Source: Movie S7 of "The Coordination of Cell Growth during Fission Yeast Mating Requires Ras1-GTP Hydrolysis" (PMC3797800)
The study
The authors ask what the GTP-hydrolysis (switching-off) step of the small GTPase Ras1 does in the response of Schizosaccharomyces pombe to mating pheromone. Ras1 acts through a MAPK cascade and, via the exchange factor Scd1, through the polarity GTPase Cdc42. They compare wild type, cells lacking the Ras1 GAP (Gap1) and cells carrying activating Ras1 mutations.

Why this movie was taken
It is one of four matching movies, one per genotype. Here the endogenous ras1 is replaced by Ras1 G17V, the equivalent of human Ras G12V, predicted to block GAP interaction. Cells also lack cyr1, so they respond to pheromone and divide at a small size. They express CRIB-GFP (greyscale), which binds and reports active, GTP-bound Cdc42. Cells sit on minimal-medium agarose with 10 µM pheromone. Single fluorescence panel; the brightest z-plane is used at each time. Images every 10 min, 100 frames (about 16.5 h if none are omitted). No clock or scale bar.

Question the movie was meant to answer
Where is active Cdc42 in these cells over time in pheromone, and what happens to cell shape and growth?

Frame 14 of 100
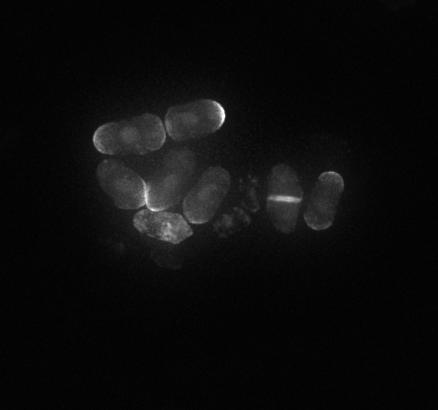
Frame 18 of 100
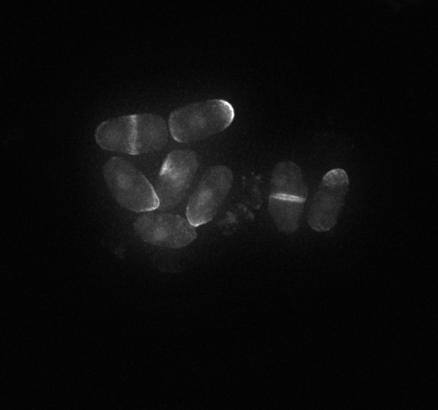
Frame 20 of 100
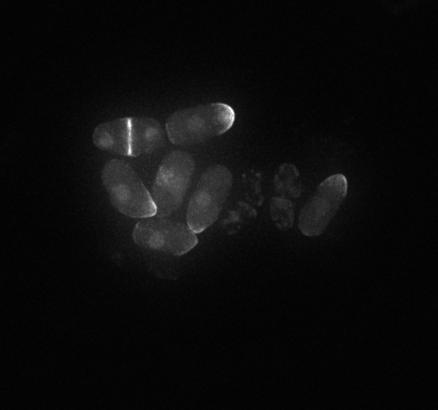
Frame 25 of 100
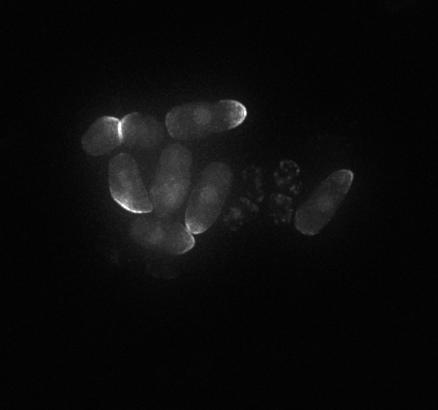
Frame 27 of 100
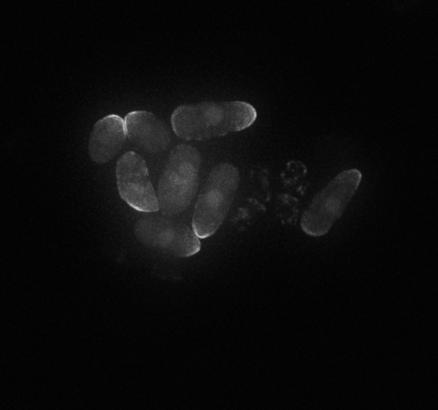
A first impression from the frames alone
Cells collapse, refill and rebuild Cdc42 polarity, sometimes at a different site. The frames show cells losing their smooth outline, nucleus or cap within about 10 min, then regaining a smooth outline and a new cap. The new site varies. The middle daughter moves to a flank, the lowest to its old end after frame 63, and the longer lower sister back to its contact tip. Known: unpartnered pheromone-stimulated cells with excess Ras/MAPK signalling can attempt fusion and lyse. Inference: these may be sublethal breaches that reseal, each acting as a natural reset of Cdc42 competition. Recovery is less expected than lysis.

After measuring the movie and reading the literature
Mutant yeast cells briefly collapse, then recover
In one movie, six yeast cells labelled as carrying an always-on Ras switch wrinkled and brightened suddenly in mating pheromone, then became smooth again within about 10-40 minutes and were still present at the end; the cause was not tested.

The cause was not tested: this material has no permeability dye, wall marker, fast imaging, osmotic support, fus1 deletion or pheromone-free control. What follows separates what is seen from what is inferred.

Seen. Over-active Ras1 is known to kill fission yeast in pheromone. Here, 6 cells abruptly wrinkle and brighten, then become smooth within about 10-40 min; 2 do so more than once, and all 6 are present at the end. Seven events in three movies were measured. The interior brightened in 7 of 7, by 11-63%. Cross-section fell 9-12% in 4 of 7 and 4-6%, near noise, in 3. Three of the 4 clear shrinkages regained at least 98% of their area; the gap1-deleted cell reached only 92-97% and appears to have been lost later. Events were not synchronous and whole-frame focus did not jump.

A septated pair that really lyses loses 43% of its signal at once and stays dim. None of the 7 events shows that. But the comparison is one pair, total signal dips 17-24% one frame before 2 events, and it settles 8-12% lower after 4. A small leak is possible. Brightening is larger than shrinkage predicts, so flattening or plane selection contributes.

Repeats: Movie S6 1 cell; Movie S8 2 cells. Wild type: none seen in about three fluorescent cells and a few DIC cells, too few for rates. One wild-type trace has an 11% area drop at frame 59, with field-wide dimming rather than brightening, so area alone is not diagnostic.

Inferred. Transient turgor loss is the best reading (about 60%); wall weakening at an unpartnered growth site is a plausible trigger (about 35%). Phototoxicity is not excluded.

The polarity-reset claim is weak. Caps move without collapse; in the lowest cell the cap vanished before collapse, and its new old-end site lasted only to about frame 69.

Labels. Figure 9, the only figure showing this experiment, puts this field under ras1-Q66L and Movie S8's under ras1-G17V. The allele is therefore uncertain, and the claim covers only the cells counted. An Expression of Concern covers Figures 6-8.

Known and new. The nearest opened paper links badly timed wall perforation to lysis. What remains new is survival of the collapse. Six searches found no report, but the most relevant paper, Merlini 2018, could not be opened.

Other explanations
1. Open breach with protein leak, then resealing: about 20%. A loss like the lysing pair's 43% is excluded in 7 of 7 measured events; a leak of about 10% or of small solutes is not.
2. Vacuole swelling or granulation: about 10%. For: enlarged vacuoles are reported by the source, dark gaps appear. Against: one-frame onset with angular outline, and reversal.
3. Focus or brightest-plane change: about 10%. For: signal dips one frame before 2 events, brightening too large, wild-type -11% area step with dimming. Against: single cells change while neighbours do not, with real outline change.
4. Phototoxic or local osmotic stress: about 10%, not excluded; events are asynchronous, which argues against field-wide drying.
5. For the cap moves: ordinary patch wandering, about 85%. Caps move without collapse (lowest cell f44 and f69-70; S8 cell f20-26), and the cap vanished before collapse at f62 here and S8 f28.

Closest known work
Nearest opened: PMC7815208 (passages): badly timed wall perforation under hyperactive pheromone signalling or in autocrine cells leads to lysis; Fus1-linked zygote lysis. Same trigger family; outcome is lysis. What is left as new: survival of a collapse, seen in 6 cells here.
PMC3797800 (opened): same cells, lysis and death, no recovery described.
PMC6070293 (passages): Ras1 patch exploration with Gap1 feedback; bears on wandering caps, no collapse.
PMC13108886 (passages): ras1.G17V prolongs Cdc42 activation; no collapse or lysis passage returned.
PMC9671092, PMC12363806 (search openings only, not opened): inappropriate wall digestion or wall holes cause lysis.
PMC5881505 (Merlini 2018), the most relevant lead, could not be opened.

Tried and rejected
Automatic segmentation merged touching cells; replaced by hand-drawn regions on aligned frames. Whole-field focus change not supported. Large protein leak tested against one true lysis and not supported; a small leak is unresolved. Collapse as the cause of site switching not supported. Six literature searches, titles and abstracts only, so absence from print is tentative. No further test was run for this revision, since the call allowance was spent.

